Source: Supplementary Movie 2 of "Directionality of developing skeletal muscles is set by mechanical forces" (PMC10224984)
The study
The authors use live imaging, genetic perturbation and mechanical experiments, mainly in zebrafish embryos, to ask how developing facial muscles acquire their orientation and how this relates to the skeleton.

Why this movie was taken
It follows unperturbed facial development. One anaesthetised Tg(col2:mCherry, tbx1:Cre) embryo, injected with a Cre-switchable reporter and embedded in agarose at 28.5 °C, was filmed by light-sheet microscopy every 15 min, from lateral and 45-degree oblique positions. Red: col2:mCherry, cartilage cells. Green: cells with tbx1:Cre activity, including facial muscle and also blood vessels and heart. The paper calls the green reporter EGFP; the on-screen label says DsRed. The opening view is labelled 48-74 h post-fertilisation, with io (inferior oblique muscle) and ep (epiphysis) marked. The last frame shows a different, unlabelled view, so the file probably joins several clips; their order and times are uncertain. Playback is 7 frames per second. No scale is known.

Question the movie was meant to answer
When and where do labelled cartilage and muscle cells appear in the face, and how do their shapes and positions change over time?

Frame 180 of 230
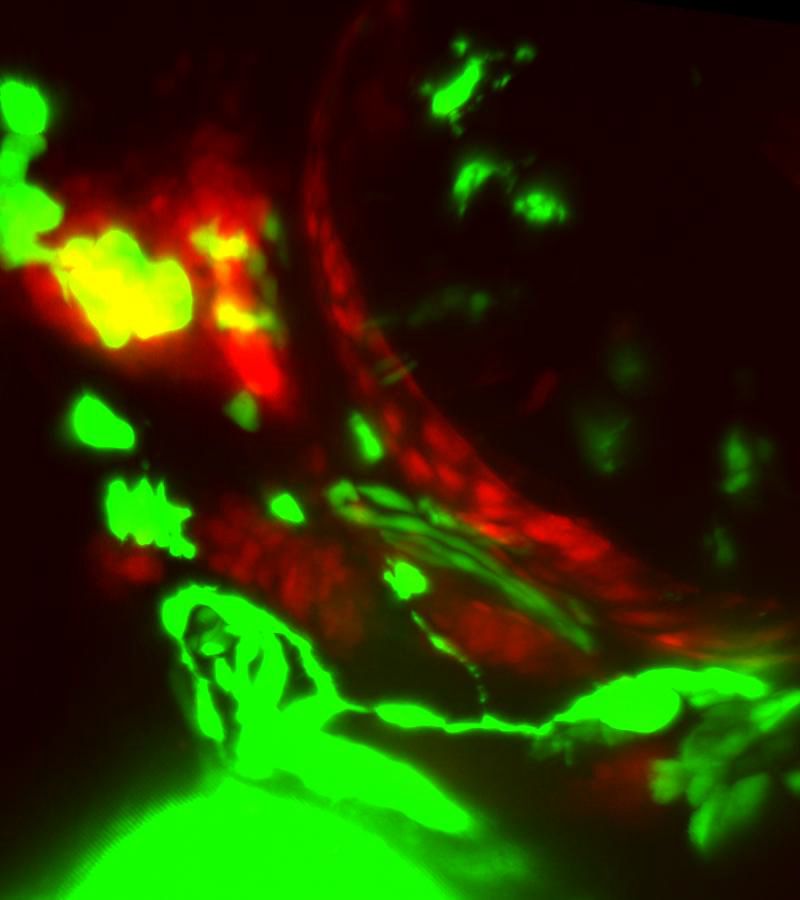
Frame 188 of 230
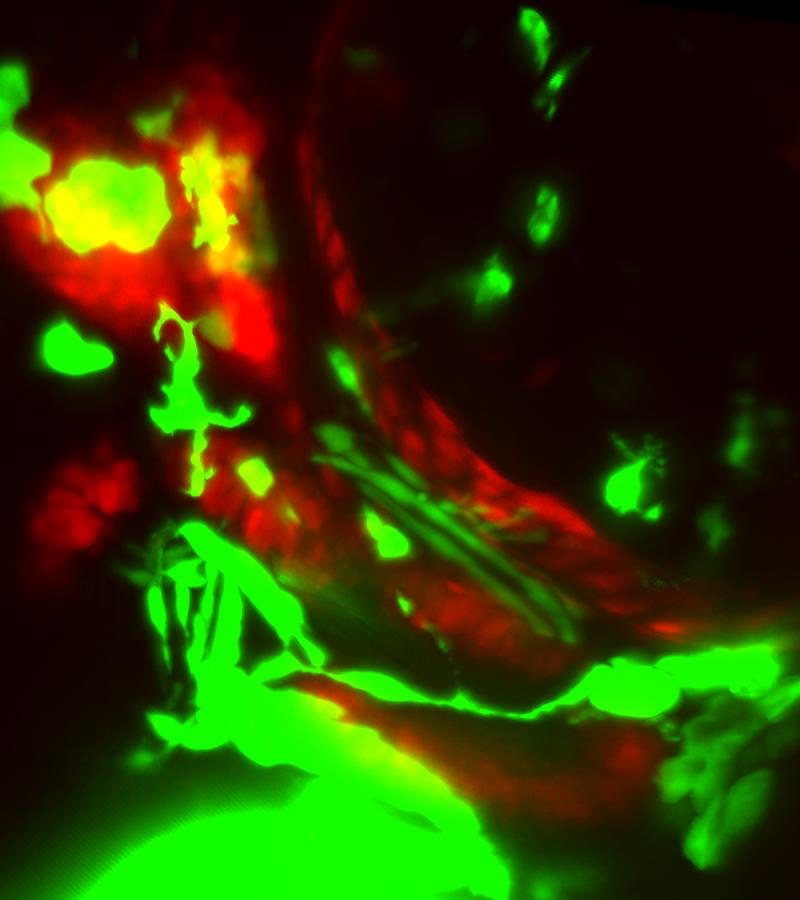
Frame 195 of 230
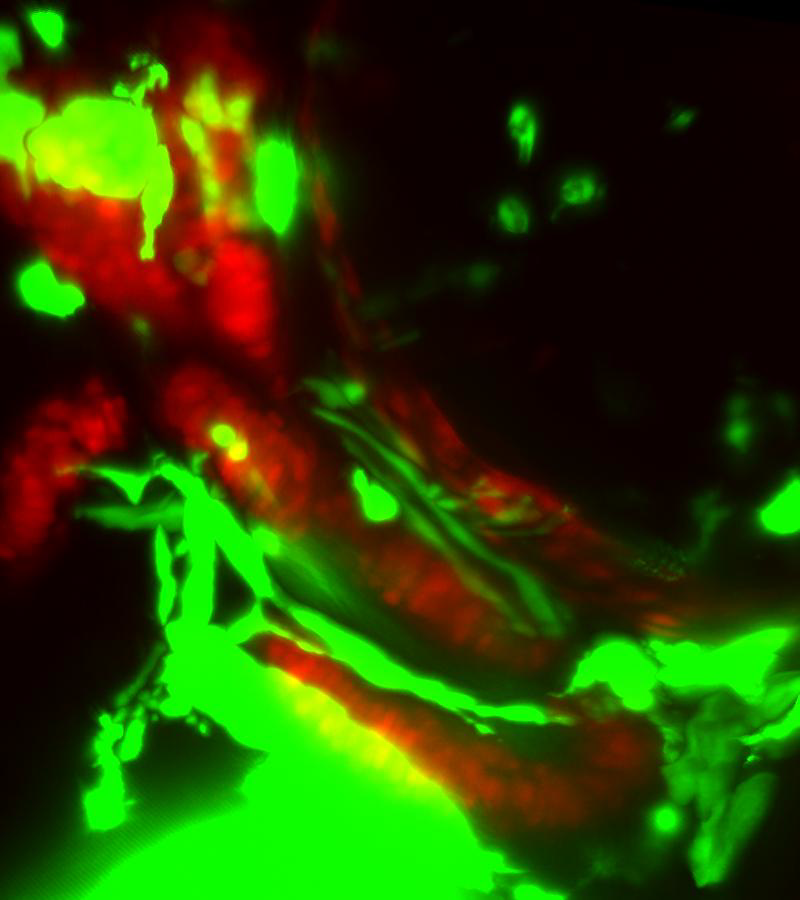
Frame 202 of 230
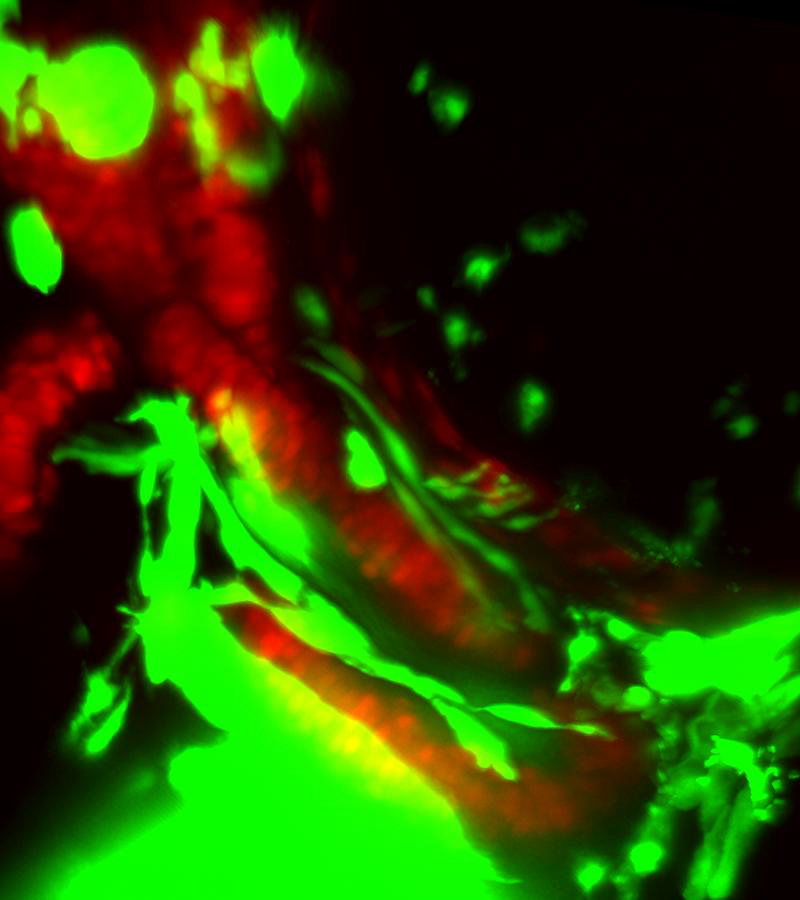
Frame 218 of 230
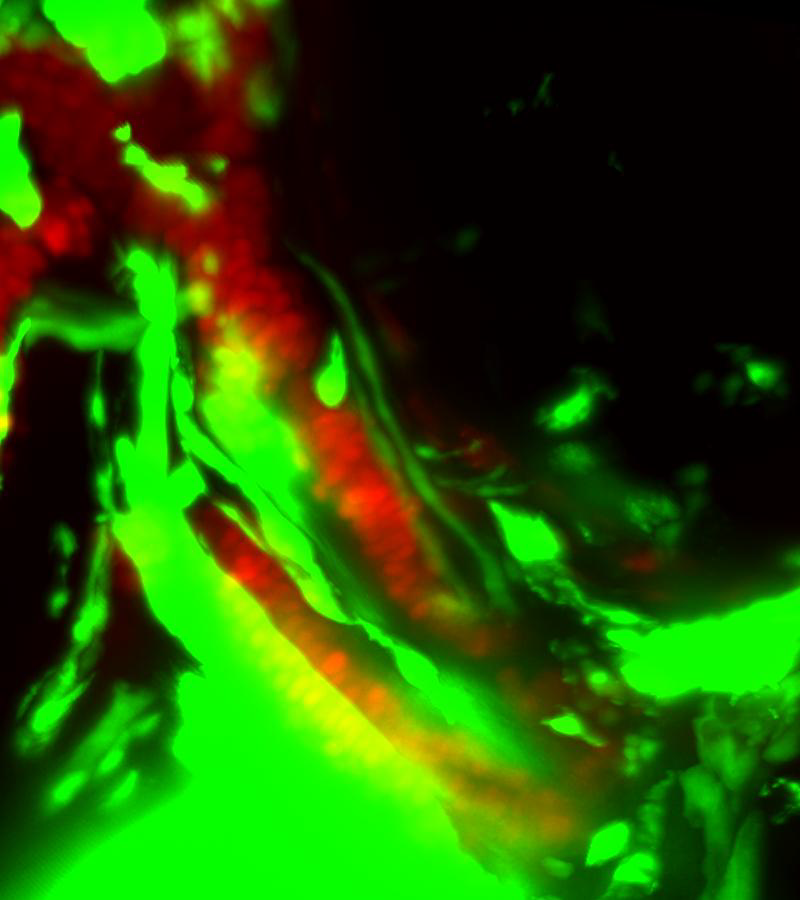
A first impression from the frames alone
The adductor's large turn is mostly shared with the cartilages beside it. By eye, the adductor stays nearly parallel to the palatoquadrate from frame 180 to 230 while both steepen by similar amounts. The ceratohyal turns the same way. Most of the roughly 35 degree turn may therefore be the whole jaw and head straightening, leaving little true reorientation of muscle against skeleton. Lengthening is separate, because the front end outruns the back end. This qualifies the obvious reading of the movie and makes the muscle-to-cartilage angle the quantity to measure.

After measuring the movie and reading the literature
Jaw-closing muscle and its cartilages turn together
In the two zebrafish embryos that could be tested, the jaw-closing muscle swings about 40 degrees on screen between roughly 50 and 72 hours of development, but the cartilage beside it swings nearly as far, so the muscle turns little against its skeleton.

What could not be tested comes first. These movies are projections, so no three-dimensional angle was measured; none of the perturbed embryos opened covers the late turn; and shared motion cannot show which tissue pulls.

The jaw-closing adductor lies beside the palatoquadrate, its front end on Meckel's cartilage. Between frames 180 and 230, roughly 53-70 hours by the clip's label, its fibres go from about 26 to 70 degrees on screen. From frame 194, when the palatoquadrate has a clear axis, muscle and cartilage turn 32 and 30 degrees, differing by 0.2 on average (spread 2.6). Motion inside the tissues gives axis turns of 35 degrees for muscle, 37 for palatoquadrate, 34 for Meckel's and 24 for ceratohyal.

Some measurements went the other way. Before frame 200 the automatic muscle-cartilage difference drifts by over 10 degrees, though hand landmarks give a steady 8.6. A second motion measure gives the muscle 55 degrees against 31 for the palatoquadrate; I think bright cells and shear inflate it, without proof.

A second embryo, Movie 8, agrees: muscle 11 to 50 degrees, palatoquadrate 2 to 45, 5-9 apart. That makes 2 of 2 testable embryos. Movies 9 and 17 end too early.

The first reader blamed the whole jaw and head straightening. The eye turned less than the muscle in both embryos: 6.5 of about 44 degrees, and 16.6 of about 39. So a rigid head turn is probably a minor part, unless the eye counter-rotates. But 'jaw-only' is wrong too: in Movie 8 the front-of-skull band turned 51 degrees, while the skull front in this movie turned about 8 over half the period. Lengthening is separate, as claimed: the front end moved about 293 pixels, the back end 124.

The paper holds most of this. It says the adductor changes direction with the translocation of Meckel's cartilage at 55-72 hours. Fig. 4a shows muscle and palatoquadrate turning together; Fig. 4d plots orientation relative to the palatoquadrate, to 56 hours. Fig. 5 and Supplementary Fig. 10 show them side by side later, without angles. Keyword searches found no late angle or head correction. Related papers, read in passages, do not give it.

Verdict: a fair caution, with modest numbers added to a known account. Seen: shared turning in two projections. Inferred: that skeleton carries muscle. The original 3-D stacks would decide.

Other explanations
1. Whole-head straightening or embryo rotation as the main cause. FOR: Movie 8 front-of-skull band 51 deg and eye margin 16.6; skull front +8 in the main movie. AGAINST: eye turned only 6.5 deg (main) and 16.6 (Movie 8); rigid rotation would turn all alike, yet the ceratohyal turns less than palatoquadrate and Meckel's. The eye could counter-rotate in its socket; untested. Likelihood as main cause 0.2; as a minor share, likely.

2. Large muscle reorientation against the palatoquadrate after about 53 hpf. FOR: offset drift before frame 200, larger muscle vorticity. AGAINST: steady landmark offset and Movie 8. Likelihood 0.1. Earlier reorientation is real and plotted by the authors (Fig. 4d).

3. Projection: head roll makes bars appear to turn. FOR: no z data; eye margin turns somewhat. AGAINST: two embryos agree. Likelihood as main cause 0.15.

4. Hand-placed regions forcing the result. AGAINST: ±15 deg tilt test, run on the main movie only. Likelihood 0.04.

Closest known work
Nearest: PMC10224984 (source; opened). Same muscle; direction change tied to Meckel's translocation; orientation relative to pq plotted to 56 h. Left as new: numbers for a near-constant muscle-palatoquadrate angle through the later turn in 2 embryos, and the smaller turn of the eye.
PMC5739505 (opened, passages): jaw muscle time-lapse; intermandibularis posterior angles toward the midline at 51-54 hpf; no adductor-palatoquadrate angle in passages read.
PMC2270811 (opened, passages): muscle anatomy and timing; fibre orientation in juveniles.
PMC4601018 (opened, passages): jaw-joint cell orientation from 3 dpf; not muscle turning.
PMC9296026 (opened, passages): larval joint growth; no muscle turning seen.
PMC3698193 and PMC3691169 (opened, passages): cartilage growth; ventral first-arch anterior extension; no muscle-cartilage angle seen.

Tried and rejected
'Jaw-specific rotation', my first wording: withdrawn after the eye and skull test in Movie 8. 'Eye rim does not turn': narrowed, since it turns 7.3 deg in frames 205-230. Palatoquadrate PCA on the earliest frames: Col2 patch nearly round, aspect 1.2. Muscle vorticity: reported but not relied on. Movies 9 and 17: too early. 3-D measurement: impossible from projections.

